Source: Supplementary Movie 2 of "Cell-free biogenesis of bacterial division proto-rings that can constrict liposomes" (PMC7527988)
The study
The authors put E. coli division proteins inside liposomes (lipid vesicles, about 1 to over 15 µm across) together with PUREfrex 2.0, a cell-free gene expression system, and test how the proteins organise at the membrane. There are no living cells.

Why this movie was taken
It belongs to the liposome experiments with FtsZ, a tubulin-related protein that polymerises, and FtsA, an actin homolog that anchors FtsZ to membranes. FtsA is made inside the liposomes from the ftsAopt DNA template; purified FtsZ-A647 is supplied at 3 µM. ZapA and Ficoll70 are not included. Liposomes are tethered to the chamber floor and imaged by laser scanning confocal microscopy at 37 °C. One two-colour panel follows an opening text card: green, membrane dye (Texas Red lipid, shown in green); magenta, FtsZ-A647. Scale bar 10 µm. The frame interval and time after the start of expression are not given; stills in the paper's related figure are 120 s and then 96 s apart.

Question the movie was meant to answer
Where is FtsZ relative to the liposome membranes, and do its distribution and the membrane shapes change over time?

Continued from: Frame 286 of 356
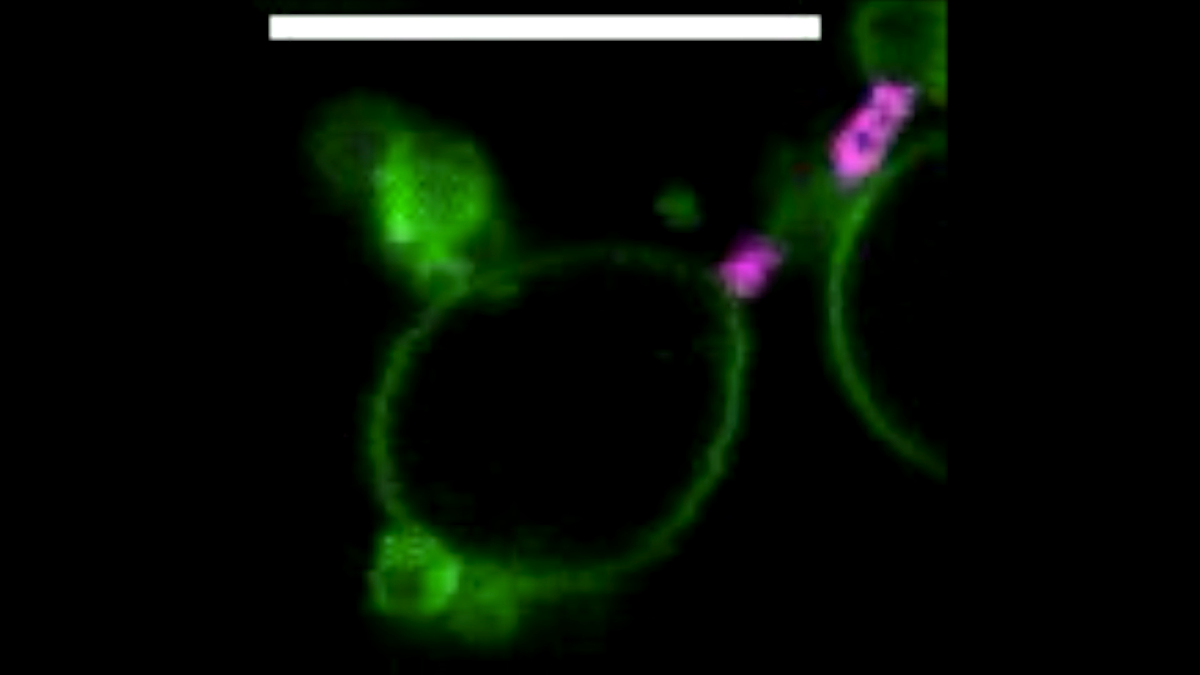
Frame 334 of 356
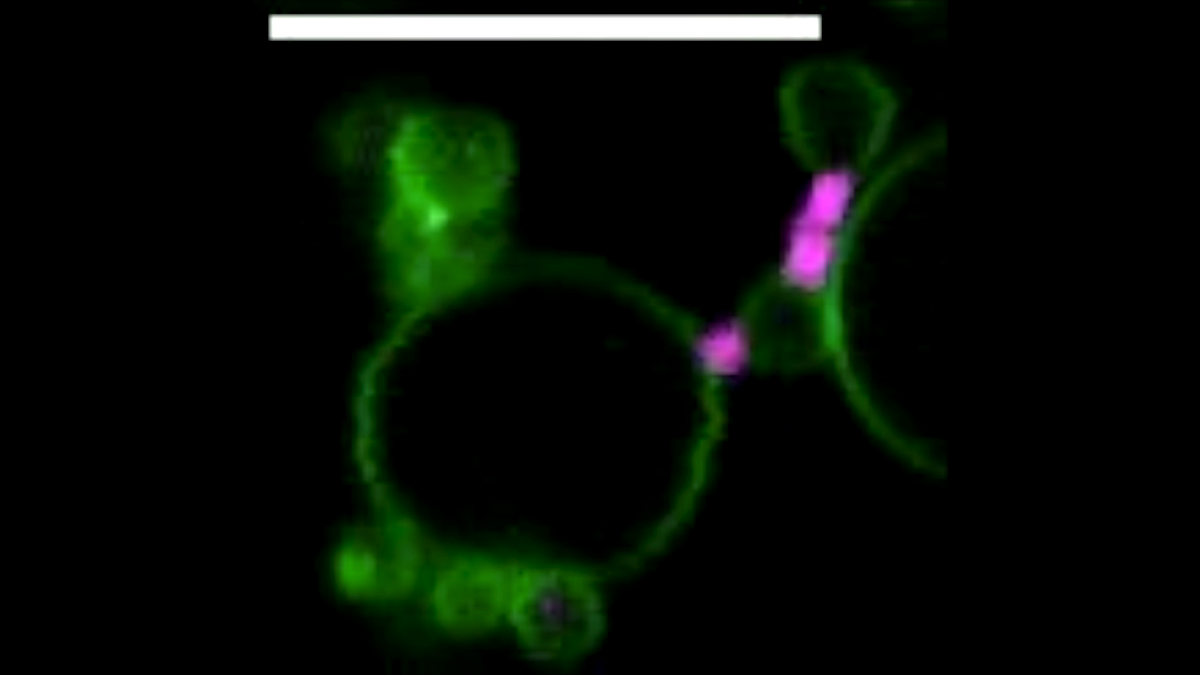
FtsZ now sits at the narrow junctions of a chain of membrane compartments. The dye-bearing body between the two FtsZ assemblies sharpens into a rimmed, dark-cored vesicle about 1.6 µm across, settling the earlier doubt whether it is a vesicle, though not whether its lumen is continuous with the others. One FtsZ focus of just under 1 µm joins it to the central liposome, and the 2 µm assembly joins it to the small neighbour, whose membrane funnels into the FtsZ. That vesicle is therefore probably the chain's terminal bulb rather than an adhering stranger. FtsA-anchored filaments may stabilise these necks, or accumulate there because curvature suits them.

The outer assembly's dim core comes and goes, and it ends as two lobes split by a thin dark band; a similar band closed before, so this is not yet fission. The centre-to-centre spacing of the two FtsZ assemblies fluctuates between about 2.8 and 3.6 µm without a trend, ending short as the central liposome rounds up, so the link flexes rather than steadily constricting. Nothing separates. On the opposite flank, a vesicle holds only faint luminal FtsZ and stays round, perhaps lacking enough working FtsA.

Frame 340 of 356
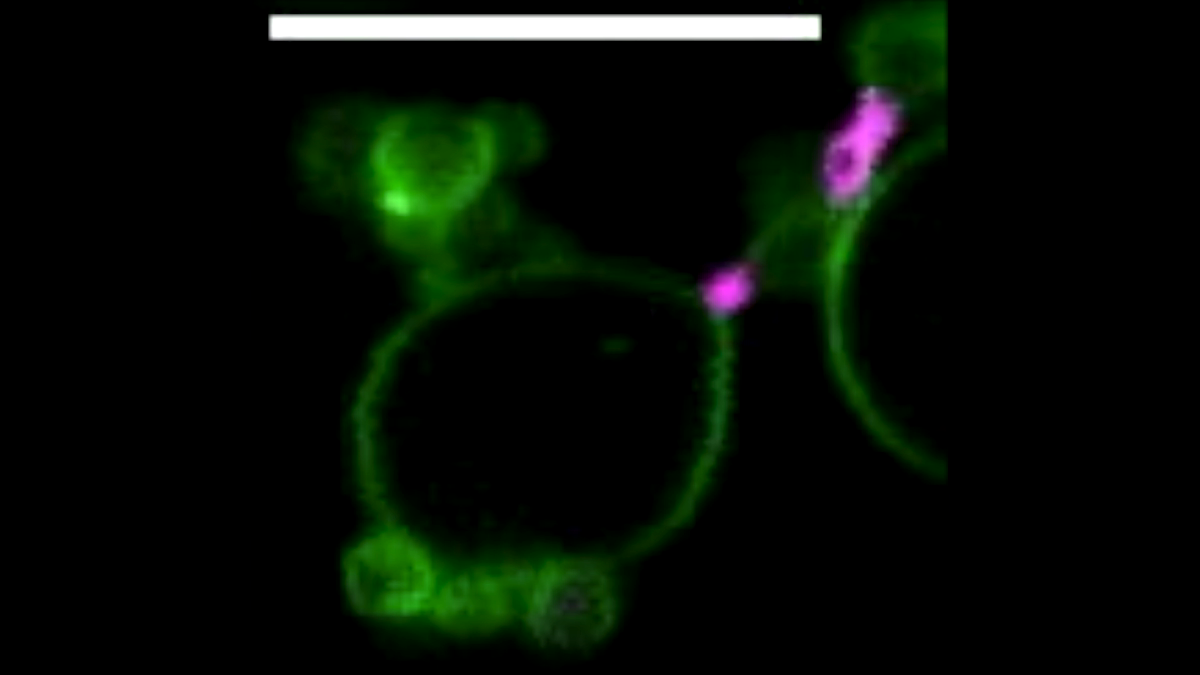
The membrane chain is drawn out as one mechanical unit, with FtsZ holding its junctions. The small neighbour and the outer assembly move away together by more than 1 µm while the large liposome beside them stays put. The inner FtsZ focus ends farther from the nearer outer lobe, about 3.1 instead of 2.3 µm. The intermediate vesicle's rim becomes an arc running from the inner focus toward the outer assembly. The central liposome is drawn into a sharp corner at that focus, which shifts by about 1 µm, and its outline becomes more elongated.

This supports a load-bearing membrane link, though tight adhesion would look similar and a continuous lumen remains unproven. The spacing reached similar values earlier, so this is one swing of a continuing fluctuation, and tilt through the section could exaggerate it. The pull probably comes from vesicle drift, since neither FtsZ assembly visibly shortens or grows.

In the outer assembly, the thin dark band has closed again, so that was not fission. The lobe nearer the intermediate vesicle now shows a dim core of roughly 0.4 µm inside a bright FtsZ rim. This recurring ring-like profile fits a coated bud or neck turning through the section. Nothing separates.

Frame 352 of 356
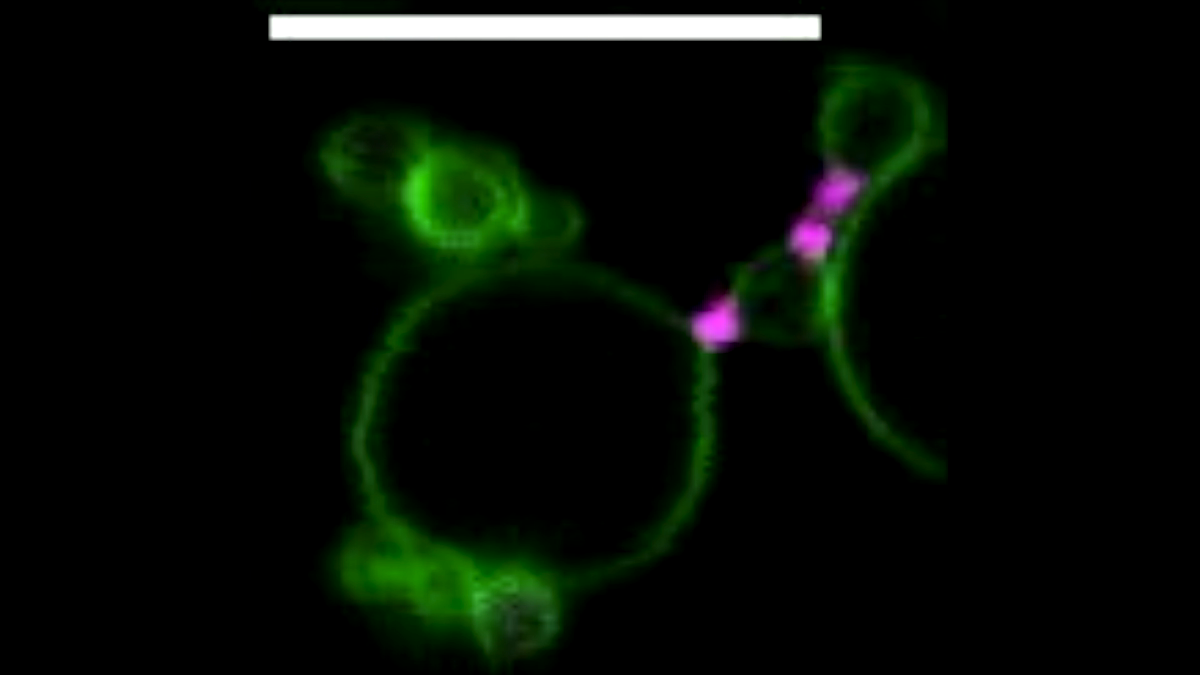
The membrane chain shortens again after its stretch, and most of its compartments now lie in one optical section. The small neighbour and the outer FtsZ assembly move back, and the gap from the inner FtsZ focus to the nearest outer lobe shrinks from about 3.1 to 2.3 µm. The central liposome relaxes with it, ending nearly circular and rounder than in any earlier image. Such paired reversal fits an elastic link moved by drifting vesicles better than one-way constriction.

The small neighbour, now a clear ring of about 2 µm, funnels into the outer FtsZ. The intermediate vesicle rounds up, then is drawn to points at its FtsZ contacts, strengthening the case for FtsZ at necks. Continuous lumens remain unproven.

The outer assembly first keeps only a trace of its dim core. It then becomes two lobes about 1 µm apart, joined by weak FtsZ signal, the deepest gap it has shown. Because they lie along the chain, two coated necks or buds in series fit better than one ring cut across. The outer assembly's FtsZ signal falls by about 40% in that step while the inner focus is unchanged, so FtsZ may have tilted out of the section or been lost there. Shallower gaps closed before, this one is seen only in the last image, and nothing has detached.

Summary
Each liposome must make its own FtsA, which anchors FtsZ filaments to the bilayer. FtsZ was already gathered in two bright membrane patches when vesicles first appeared (frame 88), so working FtsA had probably been made before then; recruitment itself was not seen. The series holds 45 distinct images, each shown for about six frames, and gives no real times. By frame 124 FtsZ formed one elongated assembly rooted on the central liposome, probably by merging of the patches, since total FtsZ signal was kept. It pivoted there while the soft membrane tapered and relaxed (frames 124–196), then appeared as a rod of 3–3.6 µm reaching the small neighbour (frame 244). By frame 268 it had parted abruptly into two assemblies, again with most of the FtsZ kept. Dye between them later resolved into a vesicle about 1.6 µm across (frame 334), so FtsZ sat at the junctions of a probable membrane chain. The chain lengthened (frame 340) and shortened (frame 352), one swing of a continuing fluctuation, and the central liposome elongated and rounded with it. The outer FtsZ ended as two lobes, with no compartment seen to detach.

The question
Partly. FtsZ location is clear: it is concentrated at the membrane in discrete assemblies, with little in the lumen, and finally at junctions between vesicles (frames 88, 244, 334, 352). Its distribution changes from patches to a rod to separate foci (frames 124, 244, 268, 352). Membrane shape changes too, with reversible tapering of the central liposome and an FtsZ-poor compartment resolved between FtsZ assemblies (frames 196, 334–352). Ring-like profiles recur in the outer assembly (frames 268–340), clearest around frame 274, but come and go. The authors read the series as ring-forming clusters that split and make several necks with blebs between them; the split and the final geometry fit this. The movie alone does not show that FtsZ drives budding: the start is missing, continuous lumens are unproven, there is no FtsA-free control, and no separation occurs. Elsewhere, FtsZ with its own membrane anchor, placed inside deflated vesicles, did form outward deformations with necks, more often when GTPase activity was normal (PMC8175707).

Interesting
1. FtsZ parts around an FtsZ-poor compartment (frames 244–352). A coated tube may pearl into bulbs and necks, with FtsZ preferring the curved necks. Alternatively, the vesicle was there out of focus: a rimmed vesicle of about the same size touches the base near frame 190, and a hazy one adjoins the second patch at frame 88. Moderate-to-low confidence. Test with fast three-dimensional imaging, photobleaching of a luminal dye to check continuity, and tubes of set radius pulled from FtsA–FtsZ liposomes.

2. The chain lengthens and shortens without steady FtsZ growth or loss (frames 268–352), and its largest late swing is matched by the central liposome's shape. FtsZ–FtsA may reinforce necks against both rupture and closure. Confidence is moderate for mechanical linkage, low for reinforcement. Test by pulling with micropipettes or optical tweezers, with and without FtsA, and by comparing GTP with a slowly hydrolysed analogue.

3. Most neighbouring vesicles show almost no FtsZ or only a faint luminal haze, and vesicles touching the opposite flank do not gather it (frames 166, 334); one small focus appears briefly on a vesicle elsewhere (by frame 136). Assembly may require a threshold of FtsA, or FtsZ encapsulation may simply vary. Confidence is high for the difference, low for its cause. Test by measuring labelled FtsA and FtsZ in single liposomes across template doses.

